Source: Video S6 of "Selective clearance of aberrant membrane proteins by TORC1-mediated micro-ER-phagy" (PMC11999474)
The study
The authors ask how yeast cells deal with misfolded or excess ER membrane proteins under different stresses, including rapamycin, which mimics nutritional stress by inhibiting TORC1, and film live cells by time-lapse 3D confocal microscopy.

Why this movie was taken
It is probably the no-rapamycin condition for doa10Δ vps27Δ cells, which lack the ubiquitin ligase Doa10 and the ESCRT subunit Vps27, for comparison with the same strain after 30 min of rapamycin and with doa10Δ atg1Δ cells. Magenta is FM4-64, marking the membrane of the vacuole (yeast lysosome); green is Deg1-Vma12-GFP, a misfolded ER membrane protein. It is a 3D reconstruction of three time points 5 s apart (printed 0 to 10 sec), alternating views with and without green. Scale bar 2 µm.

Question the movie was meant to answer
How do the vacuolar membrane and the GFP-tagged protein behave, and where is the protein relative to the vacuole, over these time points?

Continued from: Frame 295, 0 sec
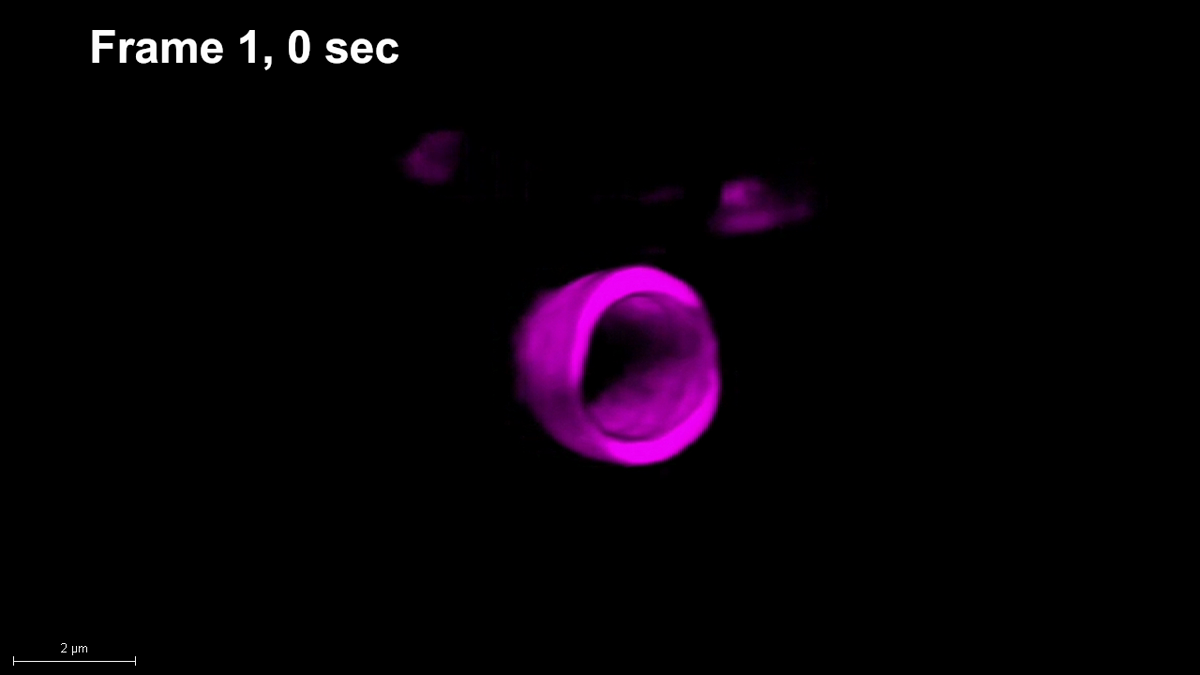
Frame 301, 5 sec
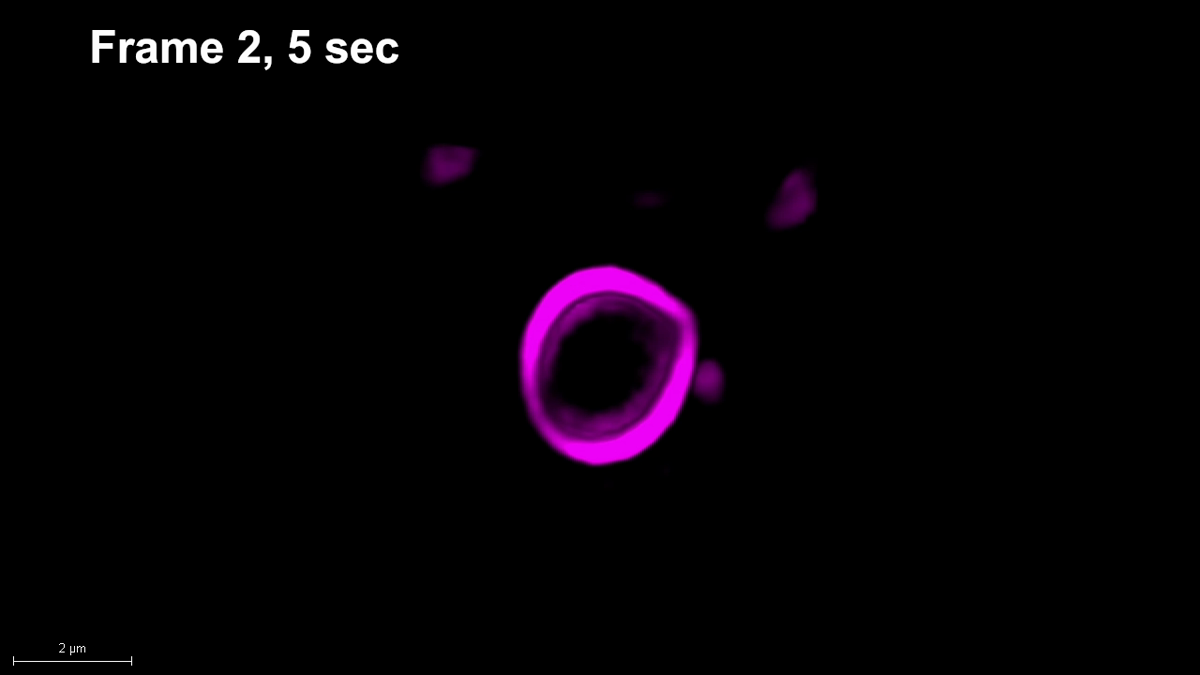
The vacuole has a different shape in the 5 sec volume: its FM4-64-labelled membrane is a somewhat oval ring with a blunt corner near the small FM4-64-positive body, where it reaches about 6% beyond the mean radius against about 1% in the 0 sec volume from a comparable angle. The membrane points outward there, with no neck or tube entering the lumen, so this is not evidence of microautophagy.

The direction of the change should not be read from the printed clock alone. In a companion 20-frame series of the same cell, this outline matches the second time point and the volume printed as 0 sec matches the third, while the first shows a still sharper corner. The corner is therefore probably relaxing, not forming. A slightly slack membrane released from pressing or tethering by an unlabelled organelle could round up like this within seconds, though that cause is a guess.

The small body is visible again beside the vacuole, confirming that it had been hidden rather than fused. At this angle near-contact still cannot prove a tether. Deg1-Vma12-GFP is still not displayed, so its position remains unknown.

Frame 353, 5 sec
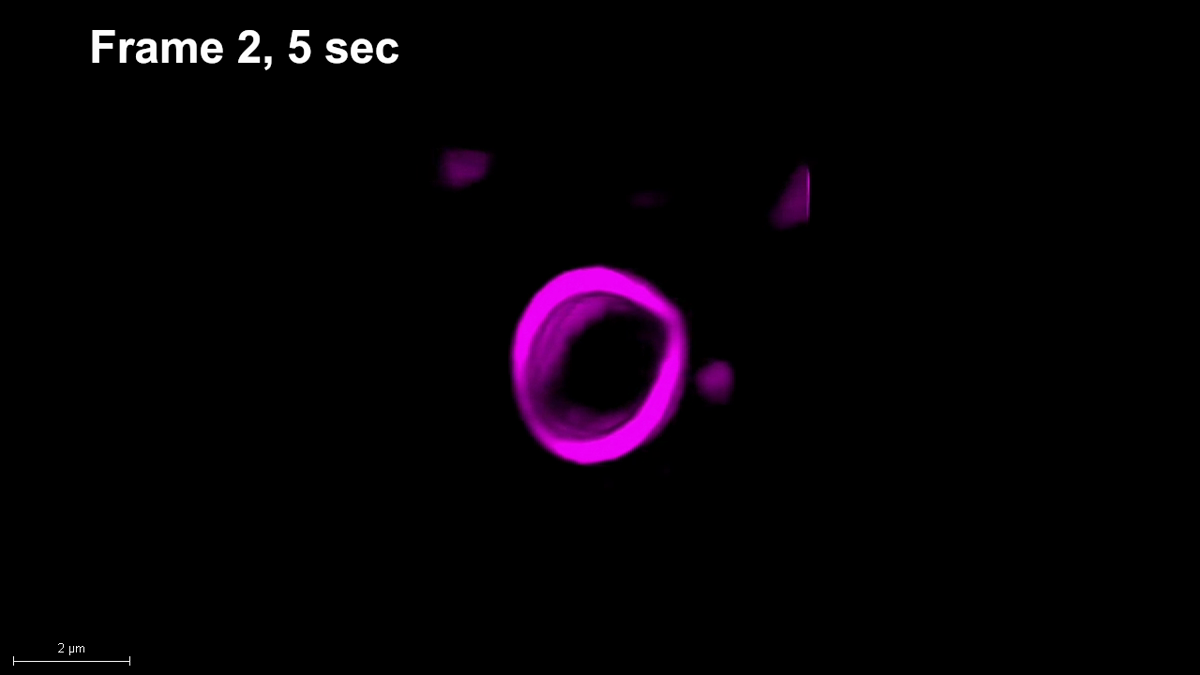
The vacuole has not moved on in time, since the clock still reads 5 sec and the reconstruction is turning. The turn does test the blunt corner. It stays at the same place on the FM4-64-labelled rim as the angle changes, so it belongs to this recorded volume rather than to one view. The membrane there points outward, which fits local pressing or tethering by an unlabelled organelle better than inward microautophagic folding. Motion during a single stack is a weaker explanation, because the companion series shows the corner at the same place, and sharper, in the preceding volume.

More of the inner wall opposite the corner comes into view, with shallow streaks but no labelled tube or vesicle entering the lumen.

The small FM4-64-positive body now shows a clear dark gap from the vacuole, about 0.2 µm wide, as in the 0 sec volume. It has therefore not visibly docked or fused in either volume, and a separate endosome remains likeliest. Deg1-Vma12-GFP is still not displayed.

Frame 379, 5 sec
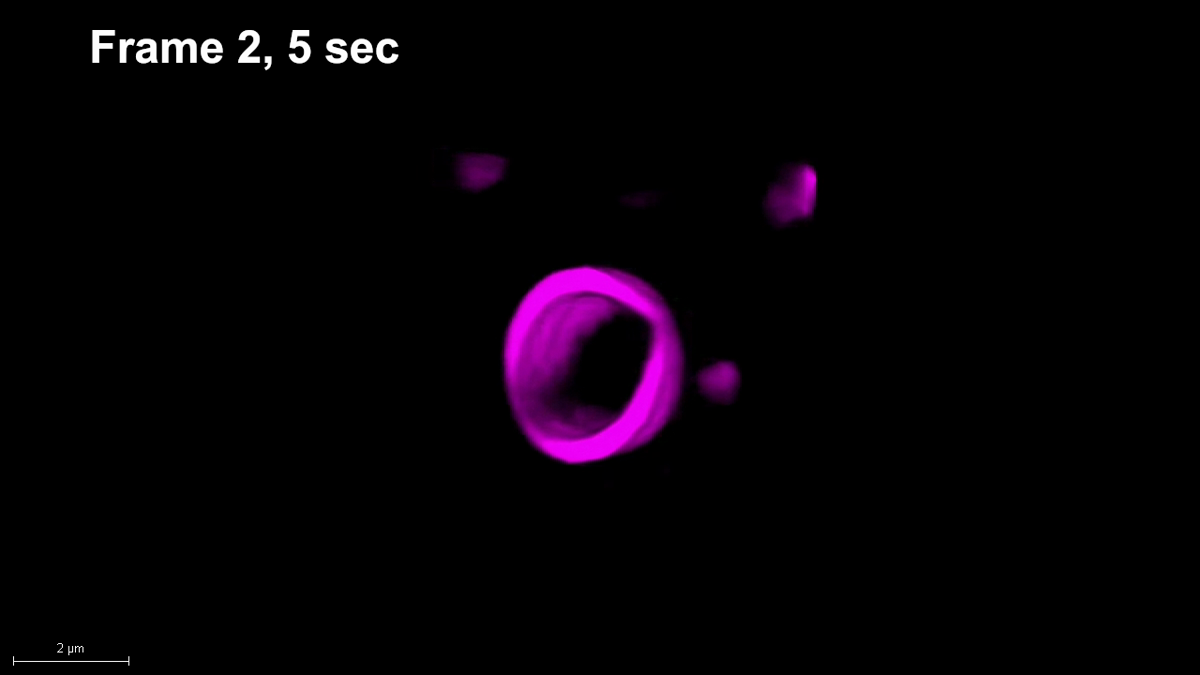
The vacuole is unchanged, since the clock still reads 5 sec, but the turn exposes its cytosolic face toward the small FM4-64-positive body and shows how deep the blunt corner goes. The corner stays sharp on the near rim, while the membrane deeper behind it curves smoothly outward. The bend is therefore local, not a ridge running the vacuole's depth. A small contact with an unlabelled organelle could make it, but so could movement while those optical sections were recorded. No pit or neck marks this flank, and no labelled tube enters the lumen, so large-scale microautophagy remains unsupported here.

The small body tapers toward the vacuole again, with a faint haze at its tip, much as it did from similar angles at 0 sec. That recurrence fits a lasting shape or optical blur better than a newly forming tether, and a dark gap remains. Deg1-Vma12-GFP is still not displayed.

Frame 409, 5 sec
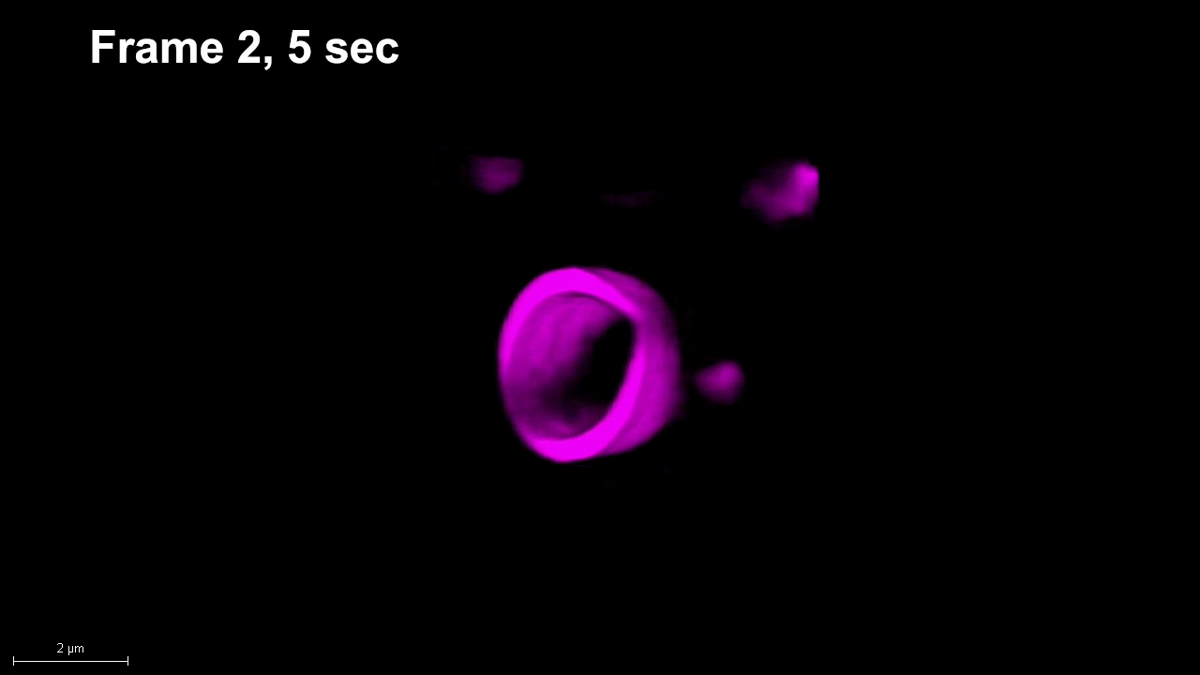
The vacuole has not changed: the clock still reads 5 sec, and the turn simply brings more of its cytosolic face toward the small FM4-64-positive body into view. That flank now shows as a broad, outwardly curved wall with only shallow streaks and no pit or neck. At 5 sec, as at 0 sec, the membrane on this side is not being drawn inward in any large microautophagic fold. The blunt corner remains confined to the near rim, which fits a local pull or push on the membrane, although no neighbouring organelle is labelled to show it.

The small body keeps its taper, and its gap to the vacuole's deeper edge stays about 0.3 µm wide but turns slightly hazier. Because this comes with the turn alone, it is not an approach or docking event, and the haze cannot distinguish a thin tether from blur between two labelled membranes. Deg1-Vma12-GFP is still not displayed, so its position relative to the vacuole remains unknown.

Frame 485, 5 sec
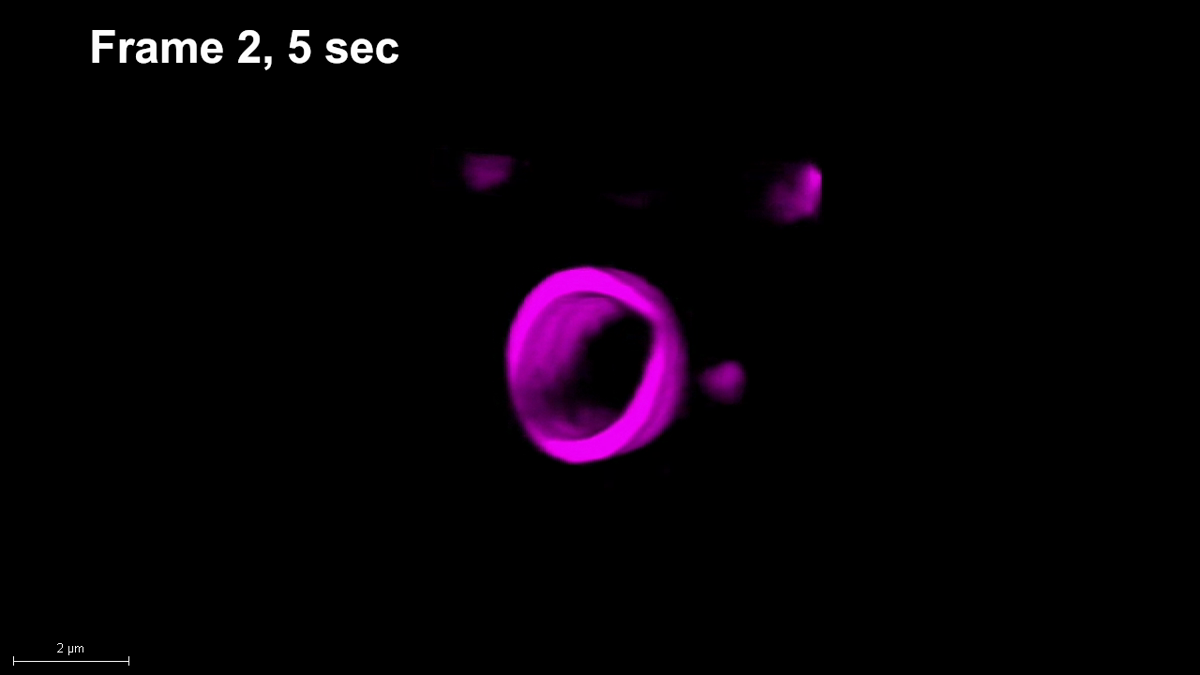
The vacuole has not changed, because the clock still reads 5 sec and the reconstruction is swinging out and then back toward an end-on view. The dark opening in its inner wall widens with the return just as it did at 0 sec. Its recurrence in a second recorded volume fits a poorly captured far cap, rather than a membrane domain that excludes FM4-64. No labelled vesicle or tube stands in the part of the lumen now open to view, so large-scale microautophagy still lacks support at 5 sec. The blunt corner stays on the same part of the rim and still points outward.

The small FM4-64-positive body loses much of its taper and haze as the tilt decreases, and its gap from the vacuole looks cleaner. A taper that grows with tilt is probably stretching along the optical axis, which weakens the case for a tether and leaves a separate endosome likeliest. Deg1-Vma12-GFP is still not displayed.

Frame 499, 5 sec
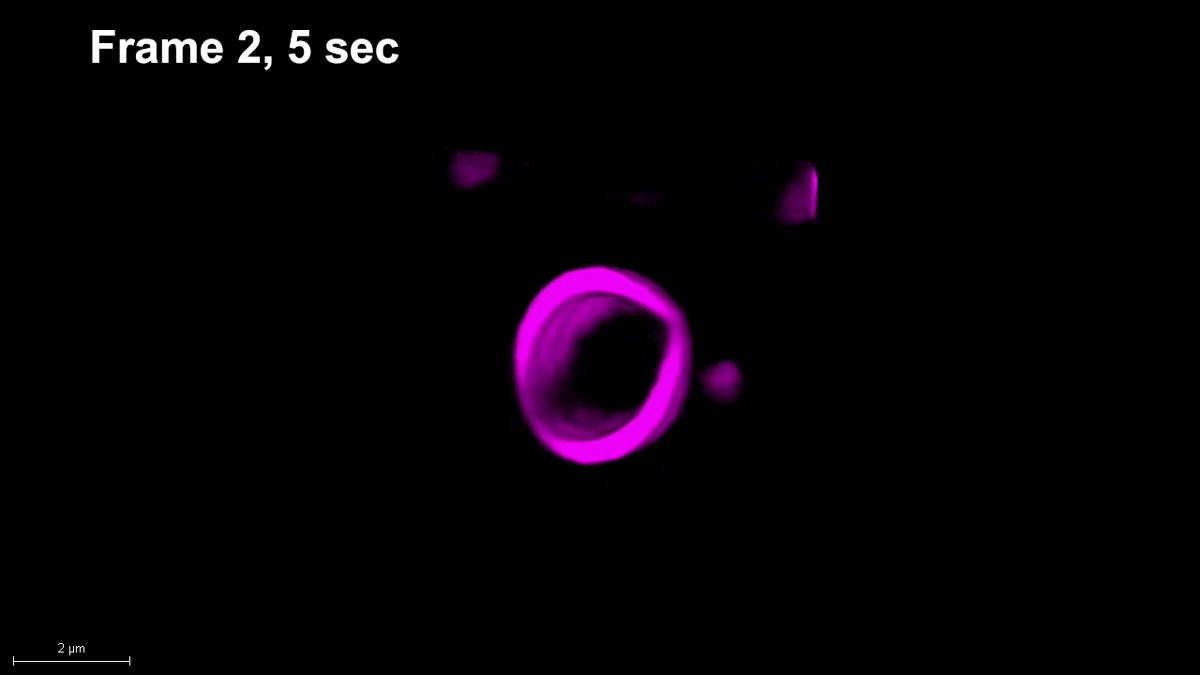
The vacuole has not changed: the clock still reads 5 sec, and the same volume is turning closer to end-on. At the blunt corner the FM4-64-labelled rim is narrower and dimmer than along most of its length, but a matching dim arc lies opposite, and the 0 sec volume has the same pair. The dimness is thus probably set by how the dye sits relative to the light, as in another cell with the same dim axis, and is separate from the corner itself. The bend, not the dimness, is the sign of a force on the membrane; an unlabelled organelle could press or pull there, which remains a guess. An inward microautophagic fold should instead add labelled membrane inside the lumen, and none appears as the central opening widens.

The small FM4-64-positive body becomes rounder as the tilt falls and keeps a dark gap from the vacuole, which further supports optical stretching as the source of its taper. Deg1-Vma12-GFP is still not displayed.

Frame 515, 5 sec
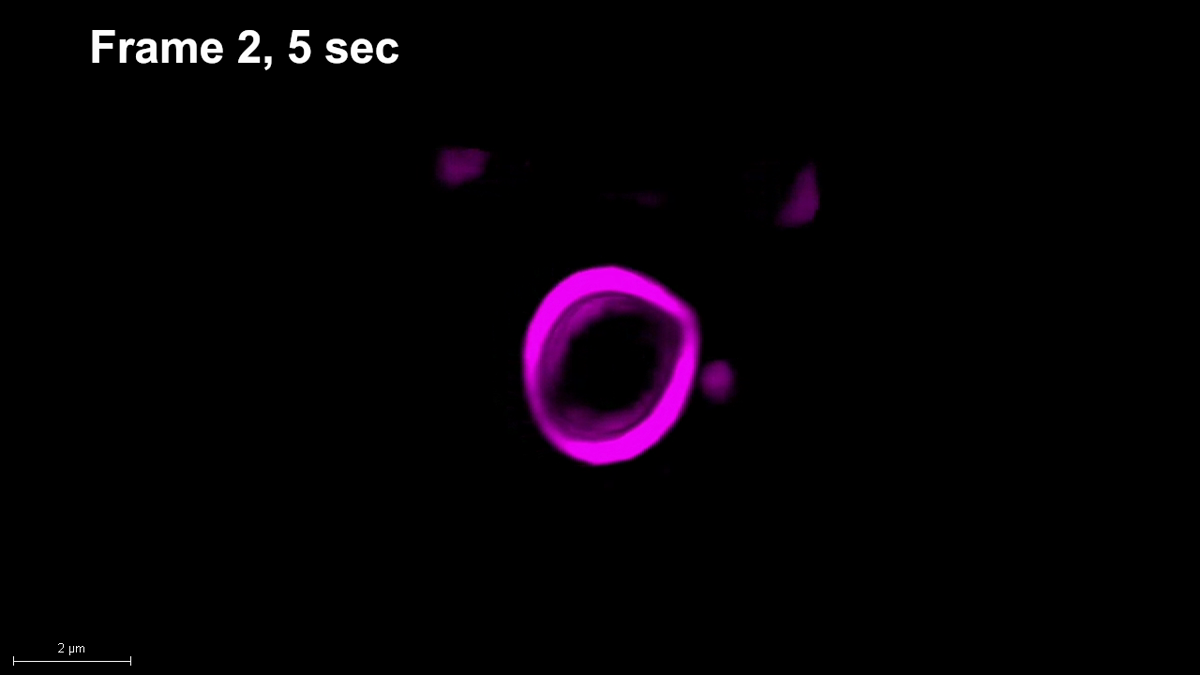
The vacuole is still at the 5 sec instant, but the volume has now turned to the end-on angle at which the 0 sec membrane looked like a near-even ring. From this comparable angle the FM4-64-labelled rim keeps its blunt corner, with straighter stretches on either side, so viewing angle does not explain the difference and the shape change between the two volumes is probably real. The outlines differ by at most about 0.2 µm, far less than the vacuole's width. The companion series of this cell places the cornered outline before the rounder one, so the membrane is more likely rounding up over about 5 s than being bent. Release from an unlabelled organelle's pressure or tether would do this, but neither is labelled.

The inner wall now shows all round, including faintly behind the corner, and no labelled pocket or vesicle enters the lumen, so large-scale microautophagy still lacks support.

The small FM4-64-positive body has lost its taper and is round, as at this angle at 0 sec, so it is probably a separate endosome. Its narrower gap comes from the turn, not docking. Deg1-Vma12-GFP is still not displayed.

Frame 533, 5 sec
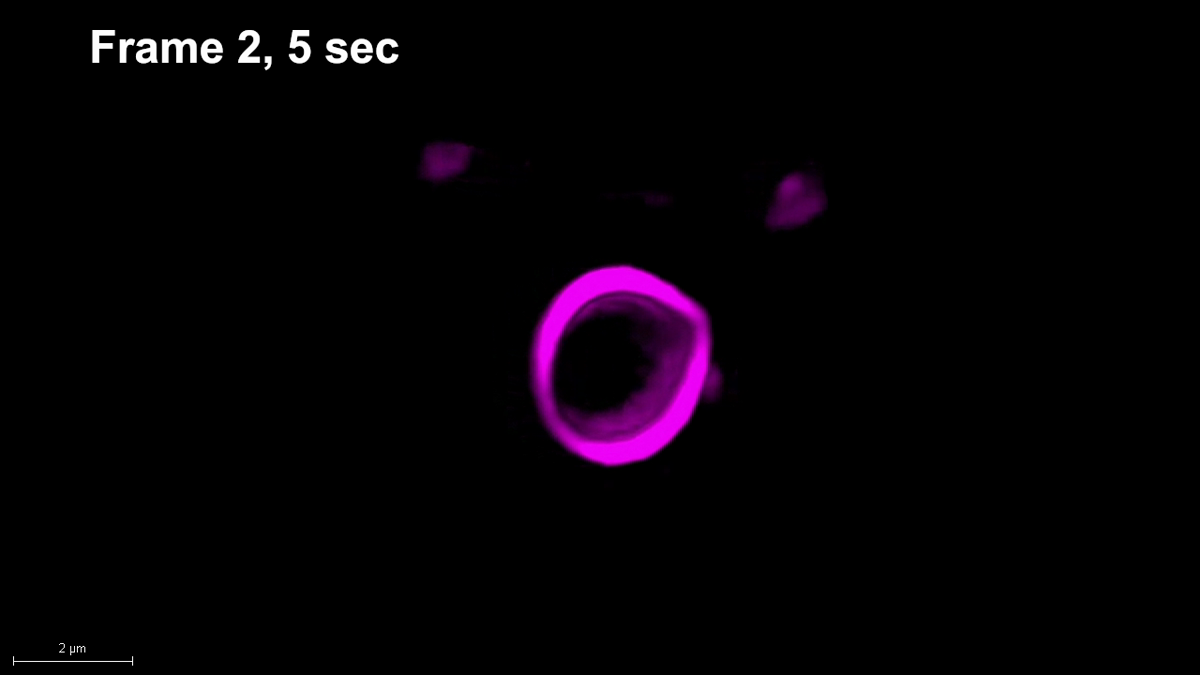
The vacuole has not changed: the clock still reads 5 sec, and the volume has turned past end-on, so the small FM4-64-positive body is slipping behind the rim rather than fusing. It was covered in the same way at 0 sec, so it probably still lies beside a deeper part of the vacuole. Free endosomes in yeast can move noticeably within 5 s, so staying put hints that this one is confined, perhaps by crowding or by a contact too thin to see. Two time points cannot show which, and an enlarged class E endosome would also move slowly.

The turn opens the inner wall on the side of that body and behind the blunt corner. FM4-64 shows a broad, graded surface there, dimmer behind the corner, with no tube or vesicle entering the lumen. The corner is therefore still an outward bend with no microautophagic pocket visible behind it. Deg1-Vma12-GFP is still not displayed.

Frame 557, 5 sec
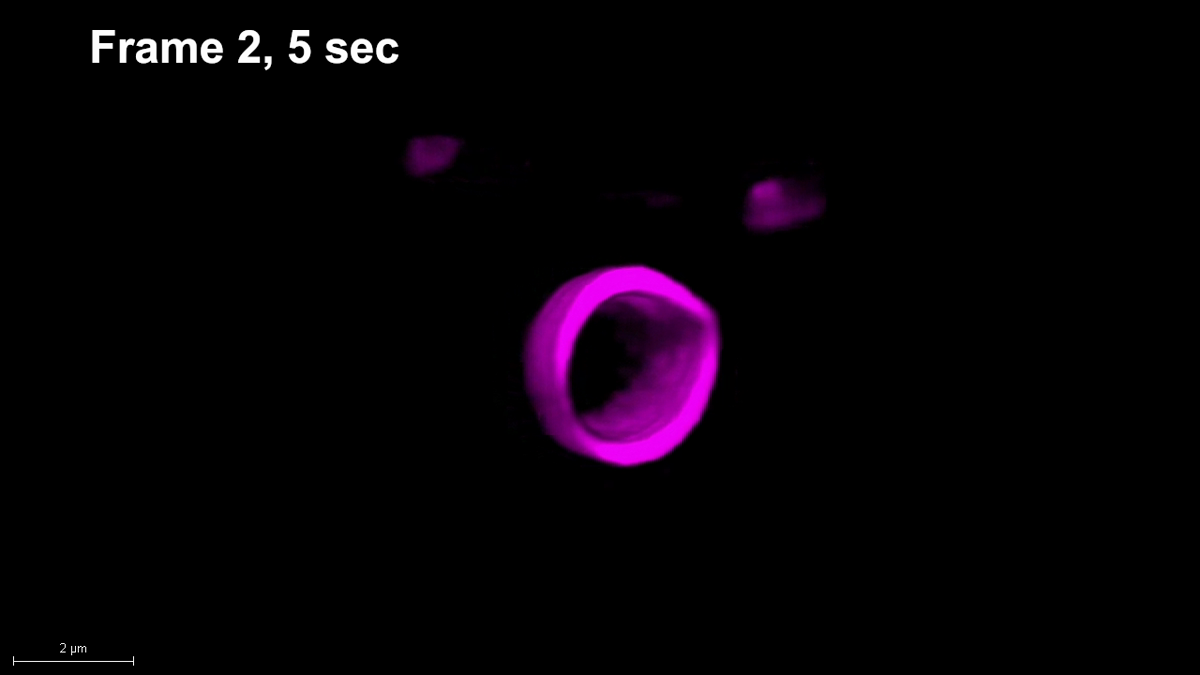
The vacuole has not changed, because the clock still reads 5 sec, but the turn brings out its cytosolic face opposite the small FM4-64-positive body. That membrane is smoothly convex, without a pit or neck, as it was at 0 sec. Both flanks have now been seen from outside in both volumes, so a large microautophagic pocket in the side walls is unlikely at either time. The small body is fully hidden behind the rim by the turn, not fused.

The inner wall behind the blunt corner is dimmer than the wall beside it, and this dimness reaches deeper than the sharp bend itself. It continues from one of the rim's two opposite dim arcs, so dye orientation is the simplest cause and it need not mark a contact. The corner could still be where nucleus or ER meets the vacuole: in other yeast work, nucleus-vacuole junctions are sites of microautophagy of nuclear envelope (PMC7352367), which would push membrane into the lumen; none does so here. Deg1-Vma12-GFP, still not displayed, could show whether ER lies against this patch.

